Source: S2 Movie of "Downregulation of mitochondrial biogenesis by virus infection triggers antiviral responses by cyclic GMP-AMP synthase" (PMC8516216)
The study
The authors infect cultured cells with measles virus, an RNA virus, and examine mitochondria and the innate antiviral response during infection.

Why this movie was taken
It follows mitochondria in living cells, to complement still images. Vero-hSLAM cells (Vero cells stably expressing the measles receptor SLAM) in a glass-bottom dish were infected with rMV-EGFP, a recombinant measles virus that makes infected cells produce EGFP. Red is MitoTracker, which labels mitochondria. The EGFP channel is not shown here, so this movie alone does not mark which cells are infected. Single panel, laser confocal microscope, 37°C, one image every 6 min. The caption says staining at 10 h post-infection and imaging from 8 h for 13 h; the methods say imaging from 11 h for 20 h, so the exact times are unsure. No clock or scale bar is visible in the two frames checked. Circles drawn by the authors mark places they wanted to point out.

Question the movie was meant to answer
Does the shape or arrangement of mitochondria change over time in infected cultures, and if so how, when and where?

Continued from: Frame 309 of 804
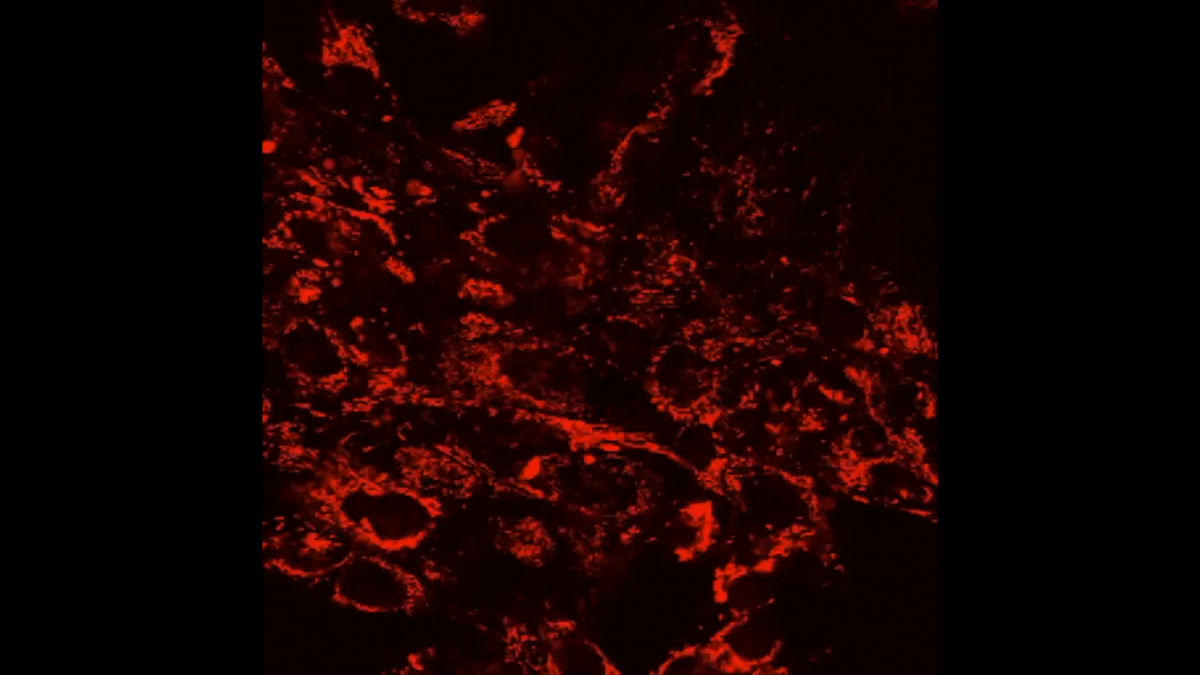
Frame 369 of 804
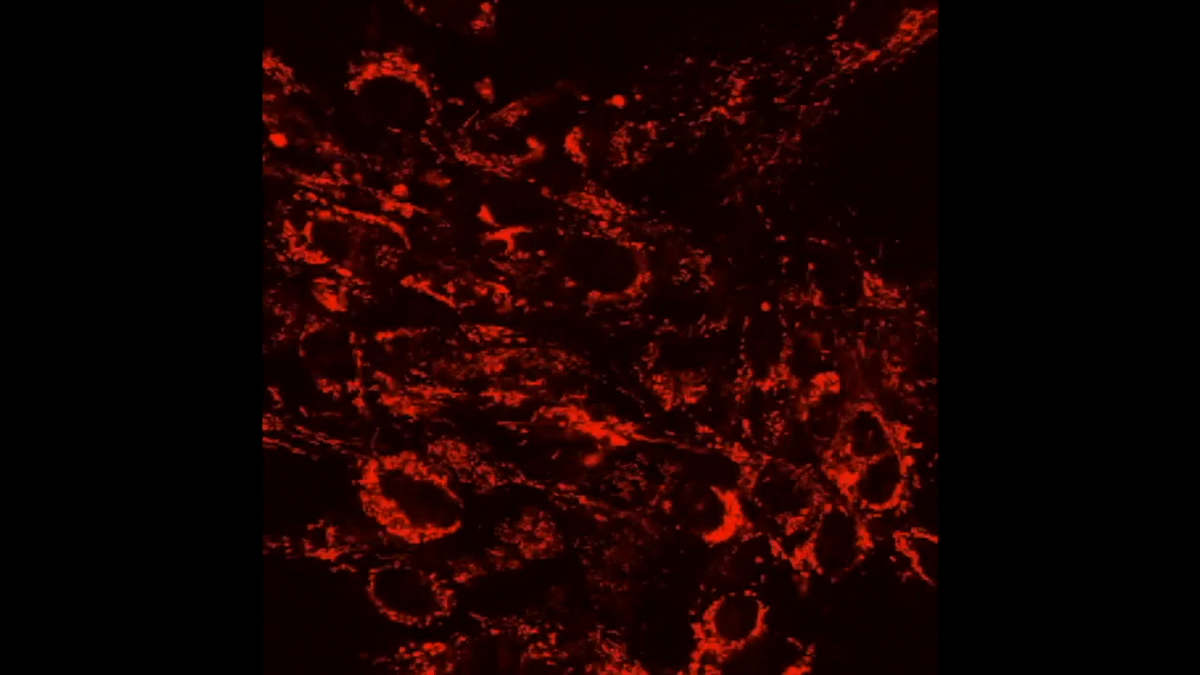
A large syncytium spreads in from the upper right, its mitochondria strung out as threads and short rods through a wide cytoplasm. In the companion recording, even EGFP fills this whole area, so it is a merged body rather than one migrating cell. Here infection brings spreading, not collapse around nuclei.

Near the right edge, mitochondria outline two adjoining nuclei as one unit: a long strand settles along their outer flank while a narrow bridge stays between them. EGFP is continuous across both nuclei with no step, which supports a shared cytoplasm.

By the lower gap, the hooked band smooths into a thick crescent cupping a dark nucleus, so what I called a mobile mass was probably one-sided perinuclear mitochondria. That cell's EGFP climbs from near background to almost its neighbours' level meanwhile, yet the crescent persists, so infection or fusion does not at once disperse it. A new collar forms around a small nucleus below, in a cell without EGFP. The lower-left collar, also in a cell without EGFP, stays thick but becomes lopsided.

At the upper island edge, the stretched strand retracts into a compact mass, then breaks into smaller clumps. The mid-island strand shortens and thickens, probably as its process retracts.

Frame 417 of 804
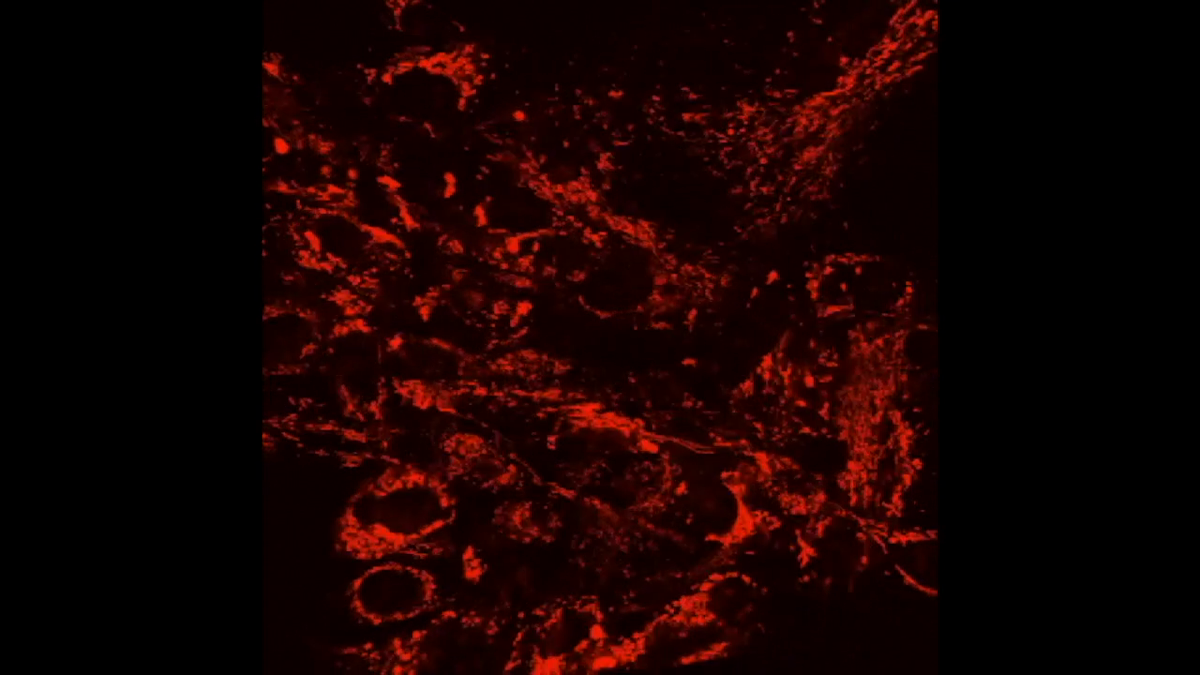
Perinuclear gathering lasts in cells that show no EGFP in the companion recording, while the syncytia spread their mitochondria. The thick lower-left collar keeps its mass but shifts toward the outer flank, leaving a thin rim on the other side as the nucleus flattens into a wide oval. Just below, the neighbour's loose ring evens out into an almost complete circle. Neither has visible EGFP. Sustained inward transport or cell rounding fits both.

By the lower gap, the recently formed collar lasts only briefly: it deforms, then draws out into a band as that cell, also without EGFP, probably elongates. The one-sided crescent above, in an EGFP-positive cell, persists but becomes angular. Gathering is therefore neither confined to one class of cell nor fixed.

Near the right edge, the shared outline around two nuclei breaks down and a column of fine, parallel threads comes to cover the area. EGFP stays continuous there, so the column lies within one syncytium, probably along bundled microtubules, and hides or displaces the nuclei. The upper-right syncytium advances with long, aligned mitochondria. Extended networks in fused cytoplasm thus coexist with collars in unfused cells.

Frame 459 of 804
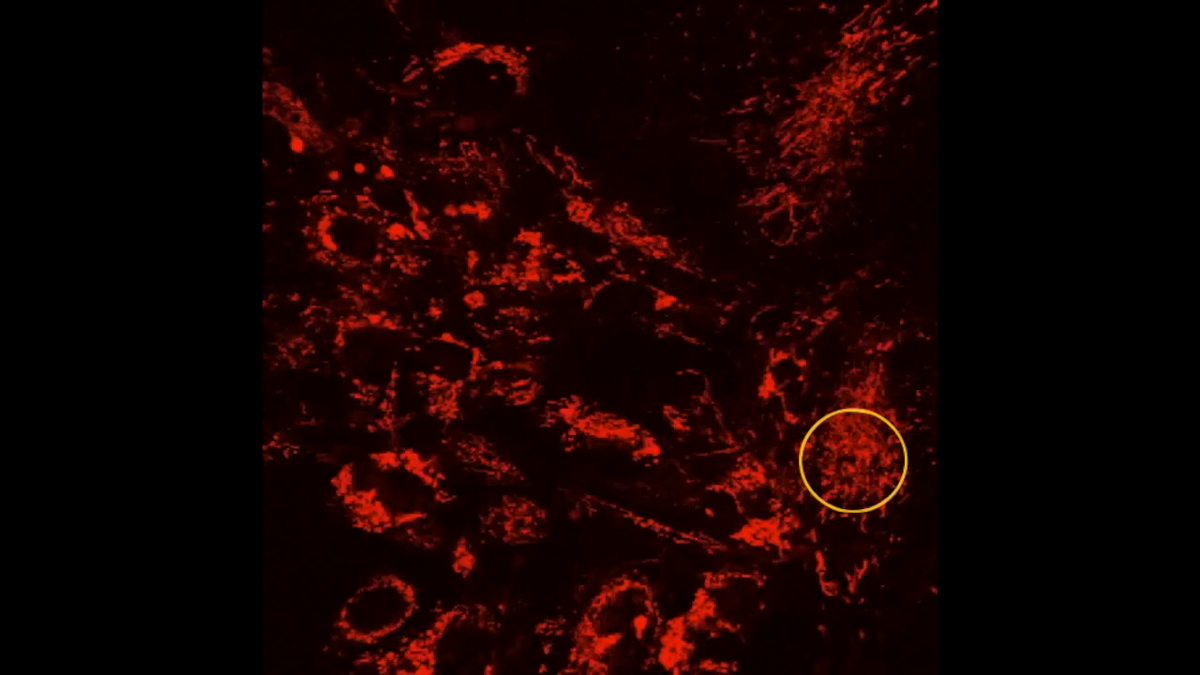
The syncytium near the right edge, circled by the authors, pulls its extended mitochondrial network into a compact one. Its column of long parallel threads first shortens and thickens, then becomes a rounded, dense mesh of short, tangled pieces. EGFP in the companion recording fills a far wider area around the mesh, so the mitochondria gather inside a broad shared cytoplasm; a small cell contracting around them would not look like this. Inward transport, with or without fission, fits best. No dark nucleus shows within the mesh, so the section may cut above or below it.

The merged cytoplasm is older than the mesh: EGFP had levelled along the right side nearly 4 h before. Fusion alone therefore does not trigger compaction immediately.

The lower-left collar, in a cell without EGFP, briefly evens out, then breaks into thick blocks with gaps, while the ring below it persists but narrows. By the lower gap, the crescent closes into a solid clump where the nucleus had been. Beneath, mitochondria from the band gather around a nucleus again.

The upper-right syncytium keeps long threads, now with a looped cluster at its rear. At the upper left, a very EGFP-bright cell appears over the island with a thin, radial spray of mitochondria. Compaction remains local.

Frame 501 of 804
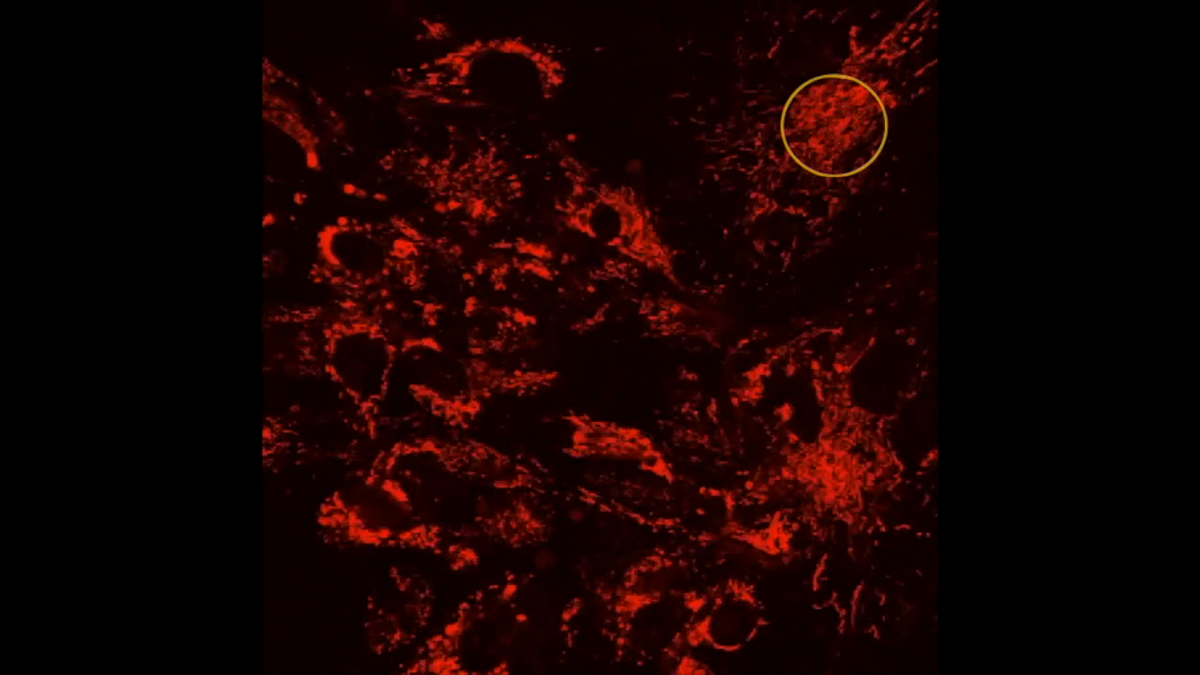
A second syncytium now compacts its mitochondria much as the right-edge one did. The upper-right body's long, aligned threads first loosen and shorten, then quite late gather into the rounded, dense mesh the authors circle, while some threads still run outward. EGFP there begins to rise as the mesh forms, so a further, brighter partner may be fusing from outside the field. Inward transport along microtubules would fit; one section cannot show whether threads were cut. The looped cluster at its rear disperses.

The right-edge mesh becomes a bright core with strands radiating between dark areas, some of them probably nuclei. Even EGFP surrounds the core, which supports a mitochondrial centre shared within one syncytium.

At the upper left, the very bright cell merges with its neighbours: its EGFP falls by about a quarter while theirs more than doubles (frames 471 to 501). Its radial spray of mitochondria stays put and becomes denser.

The opposite of compaction happens at the lower left, in cells without EGFP. The thick collar closes briefly, then opens on one flank into a lower mass and a looser arc, and the long-lived ring below breaks into scattered dots, though focus may contribute. Compaction reaches another syncytium, but is still not culture-wide.

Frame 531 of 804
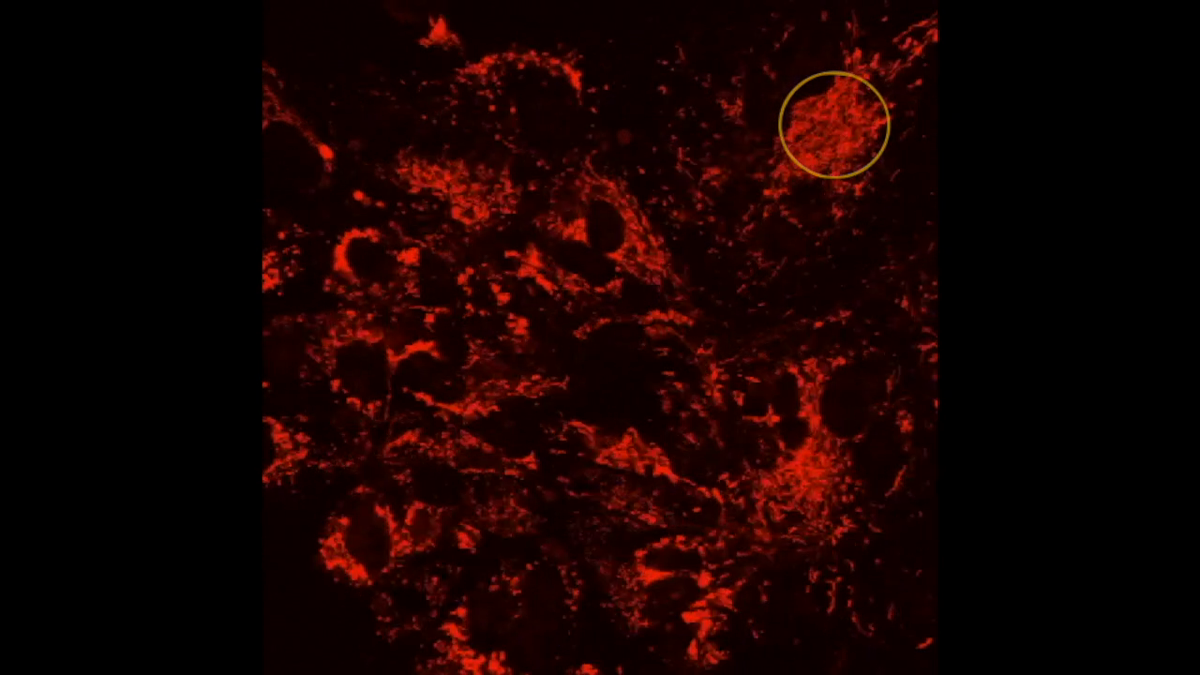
The two compacted syncytia hold their dense mitochondrial networks. In the circled upper-right one the mesh brightens and gains a sharper edge, while the threads running from it toward the island shorten into scattered pieces. EGFP around it more than doubles meanwhile, so cytoplasm from a brighter partner is probably still flowing in. Continued inward transport would fit, with or without fission.

The right-edge mesh stays dense but loosens at its rim. Above it, mitochondria narrow into a column between dark ovals. The larger ovals are filled with EGFP at the level of the cytoplasm, as nuclei are, so several nuclei flank one mitochondrial centre in a syncytium; two small ones lack EGFP and are trapped, unfused cells or their remnants. A neighbouring bright clump opens into small loops, then disperses.

At the upper edge, a cell with an arc of mitochondria around its nucleus fuses: its EGFP jumps from background to its neighbour's level within about 12 min. The arc keeps its shape, so mixing of cytoplasm again precedes any mitochondrial rearrangement.

The second dark oval beside the central upper nucleus has no EGFP, so it is a squeezed neighbour rather than a fused nucleus. At the lower left, the opened collar closes around a nucleus again.

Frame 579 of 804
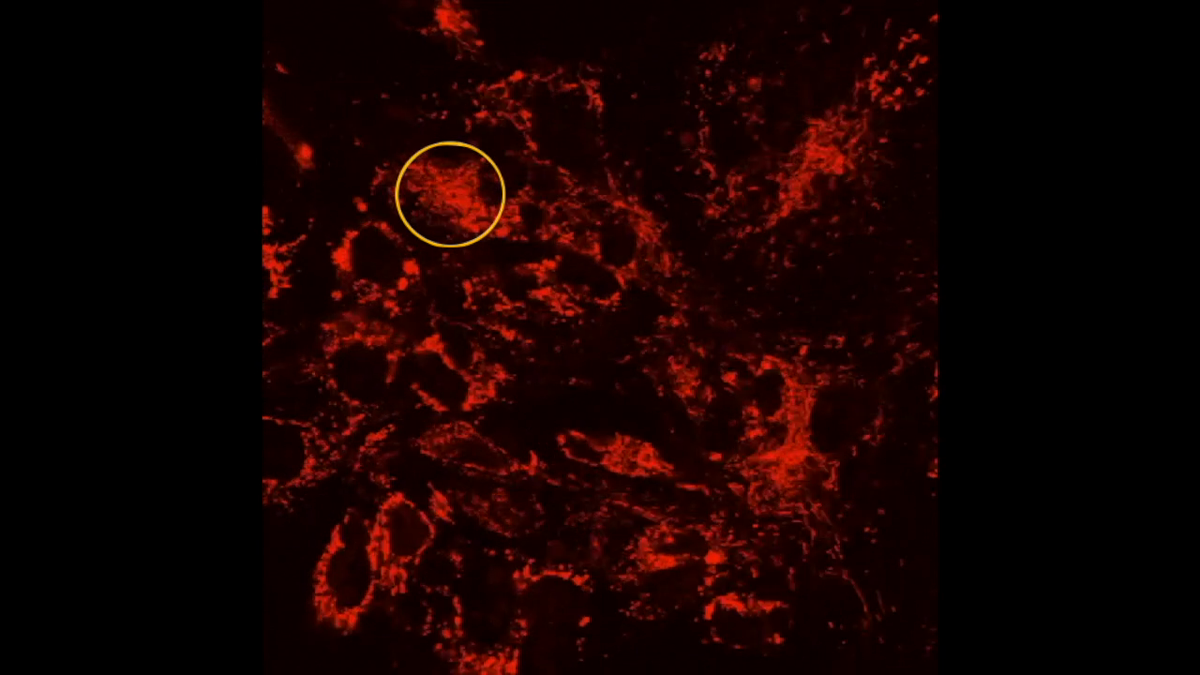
A third mesh forms, circled in the upper-left syncytium. Its broad, ragged band of mitochondria draws in over the first half of the interval to a dense mesh, then holds. The bright cell that carried this band fused with its neighbours about an hour earlier, so compaction again follows fusion. Nearby, the arc of mitochondria from the newly fused upper-edge cell loosens into scattered threads.

The upper-left and upper-right syncytia now merge: the sharp step in EGFP between them blurs and the two levels become nearly equal by the end. Meanwhile the upper-right mesh loses its round shape and narrows into a spindle, with separate, rounded mitochondria at its outer end, suggesting local fission. The cytoplasm around it stays broad, so the spindle is the mitochondrial mass being drawn out, perhaps by flow or microtubule rearrangement.

The right-edge mesh keeps its core between nuclei and sends long, fine threads outward. This aster-like layout suggests microtubules focused on a shared centre, and shows that clustering need not cut every tubule. It still has its own, lower EGFP level, so it is not yet joined to the others.

The mid-island strand loses its tail. At the lower left, in cells with little or no EGFP, the collar stretches into an oval as its neighbour's clump opens into a second ring.

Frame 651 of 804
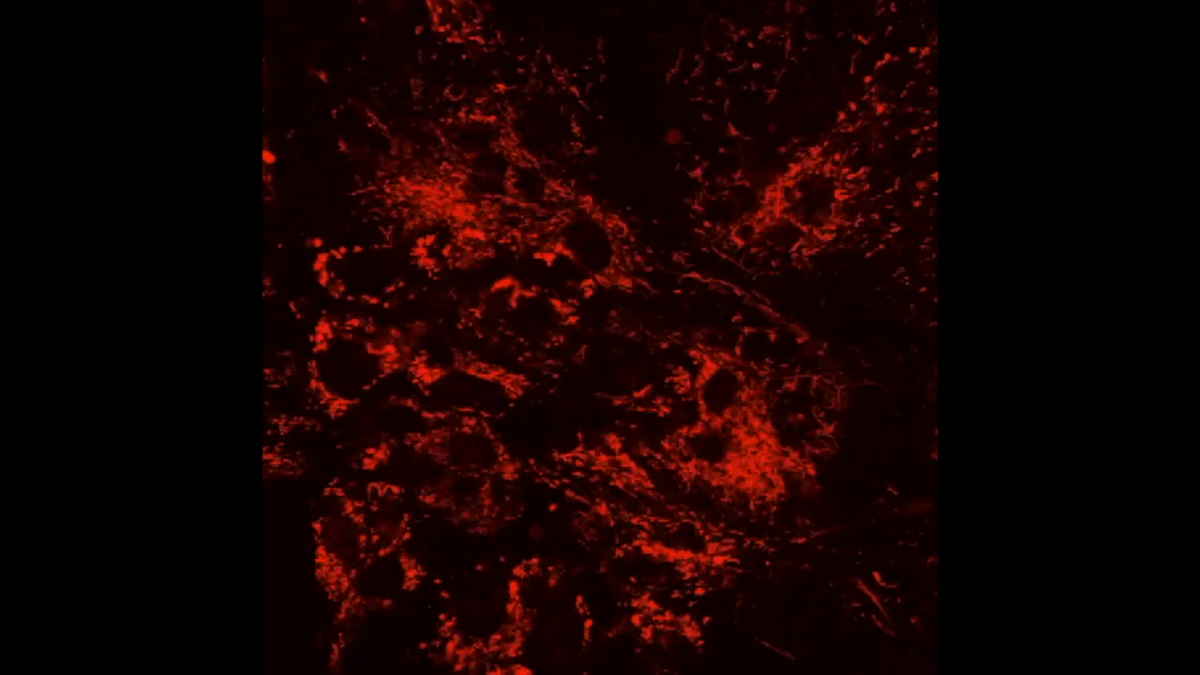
All three mitochondrial centres now lie in one merged cytoplasm, yet they stay apart and behave differently. The right-edge EGFP level rises to match the upper two by about the middle of the interval, although a wedge-shaped gap still partly separates it from the upper-right region.

The upper-right spindle loosens, and its mitochondria then rim an EGFP-filled dark oval, a nucleus, with short pieces around it. Compaction there was not an end state, though a section shift could uncover the nucleus. The right-edge mesh first spreads, then gathers into a broad, denser patch with several nuclei at its margin. The upper-left mesh loosens into a core with radiating threads that blend into the central upper network. Separate microtubule-focused centres that survive fusion of their syncytia would explain this.

From the central upper region, long threads progressively reach toward the right-edge cluster. They run through a bridge of continuous EGFP-filled cytoplasm, probably along microtubules extending across the fusion site.

Meanwhile, in a mid-island cell without EGFP, the dense body briefly opens into a ring, then disperses into short rods, and the lower-left collar, also in a cell without EGFP, breaks open. Clustering and extended tubules therefore still coexist, with no culture-wide fragmentation.

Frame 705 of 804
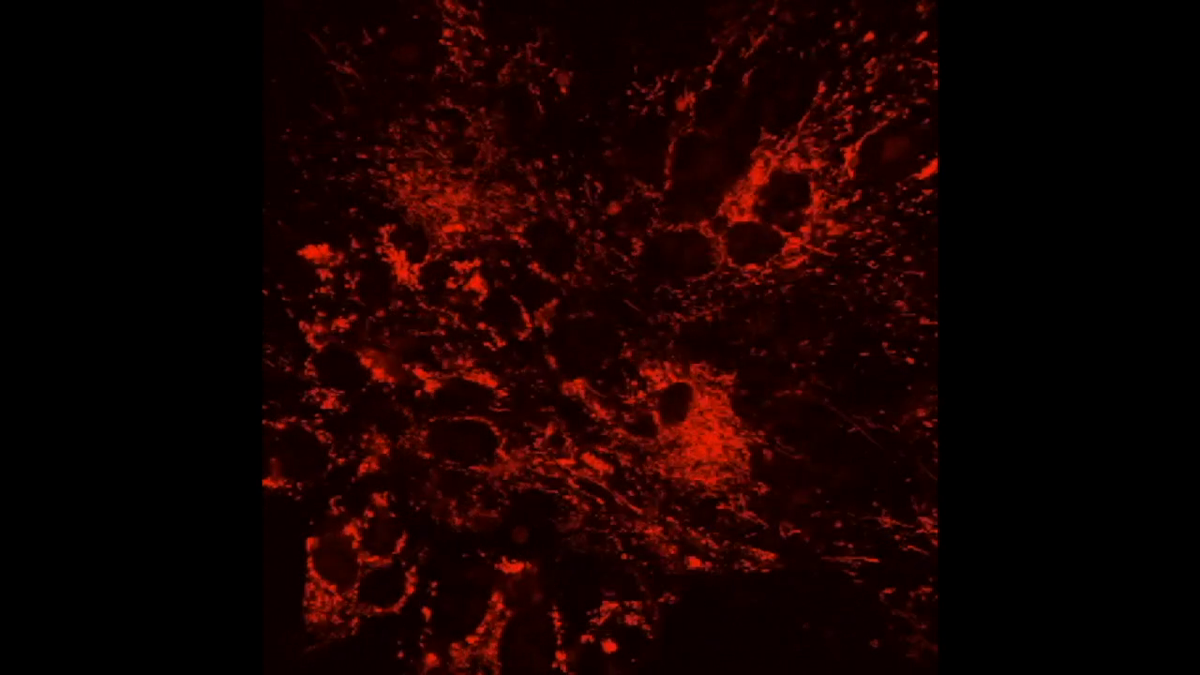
The right-edge and upper-right centres strengthen while the upper-left one disperses, all within a cytoplasm that finishes joining: the gap in EGFP between the right-edge and upper-right regions closes late in the interval. The right-edge patch gradually consolidates into a dense mesh with a sharper outer border, as fine threads around it disappear and the lower of its two flanking nuclei fades from view late. Inward transport would fit, with that nucleus leaving the section.

In the upper-right region, mitochondria regather into a thick mass beside a nucleus, so the earlier opening was reversible. A second dark oval clears below this nucleus early and a third emerges beside it later, with only thin mitochondrial strands between them. All three fill with EGFP at the level of the surrounding cytoplasm, so they are nuclei of the syncytium gathering around one dense mass.

The upper-left mesh loosens steadily into a fine, diffuse network. The long threads through the central upper bridge break into scattered pieces early, so that arrangement was transient; fission or sliding apart could explain it. At the lower left, mitochondria outline adjoining nuclei in cells with little or no EGFP. Aligned threads elsewhere still argue against culture-wide fragmentation.

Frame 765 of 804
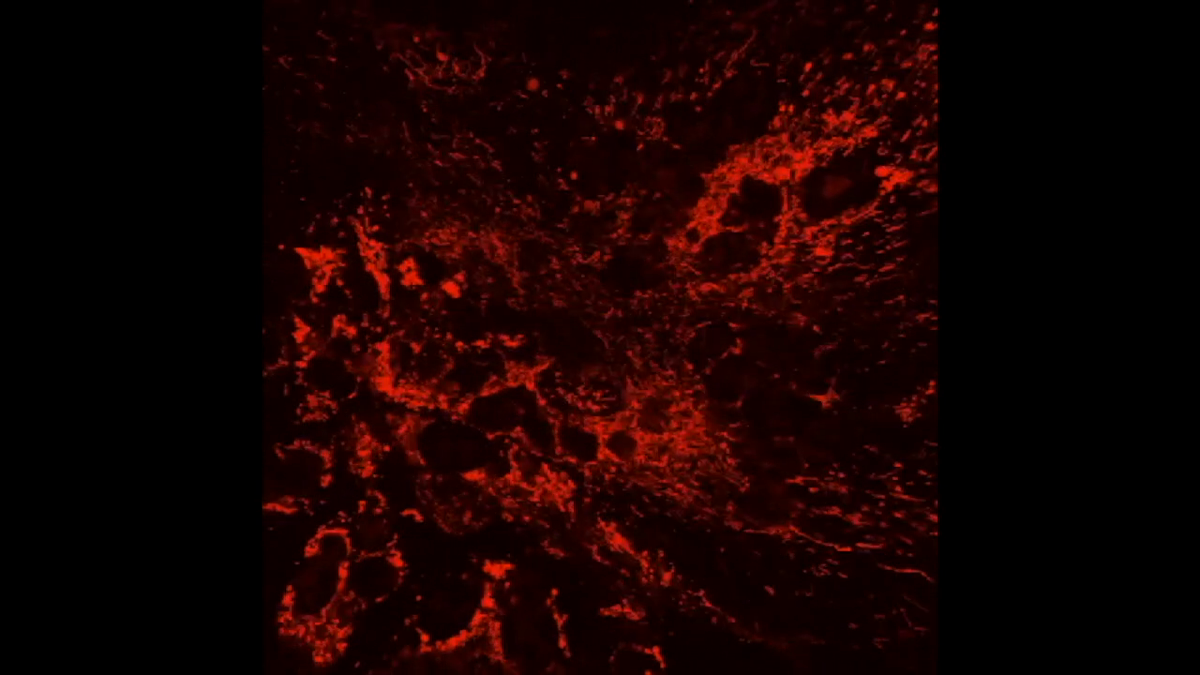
The two remaining mitochondrial centres part ways: the right-edge one loosens while the upper-right one spreads along its nuclei. The right-edge mesh begins losing density early and ends as a diffuse, fine network, so even its renewed consolidation was reversible. Its flanking nucleus blurs late as two smaller dark ovals clear beside the mesh, next to larger ones outlined by thin mitochondrial strands. EGFP fills these ovals, which vacuoles would exclude, so they are nuclei collecting in the syncytium. Between them sit a few bodies with no EGFP, unfused cells squeezed by the growing mass.

In the upper-right region, the dense mass draws out into a thick, curved band. A nucleus from the outer side comes closer, and mitochondria now rim both it and the original nucleus. The earlier third nucleus drifts away and fades from the MitoTracker image, but its site remains within the same EGFP-filled cytoplasm. Nuclei therefore move independently in the syncytium while mitochondria follow only some of them, consistent with microtubule-based positioning.

The upper-left network keeps thinning. Aligned threads extend toward the lower gap, probably along microtubules in spreading cytoplasm, so clustering still occurs without culture-wide fragmentation.

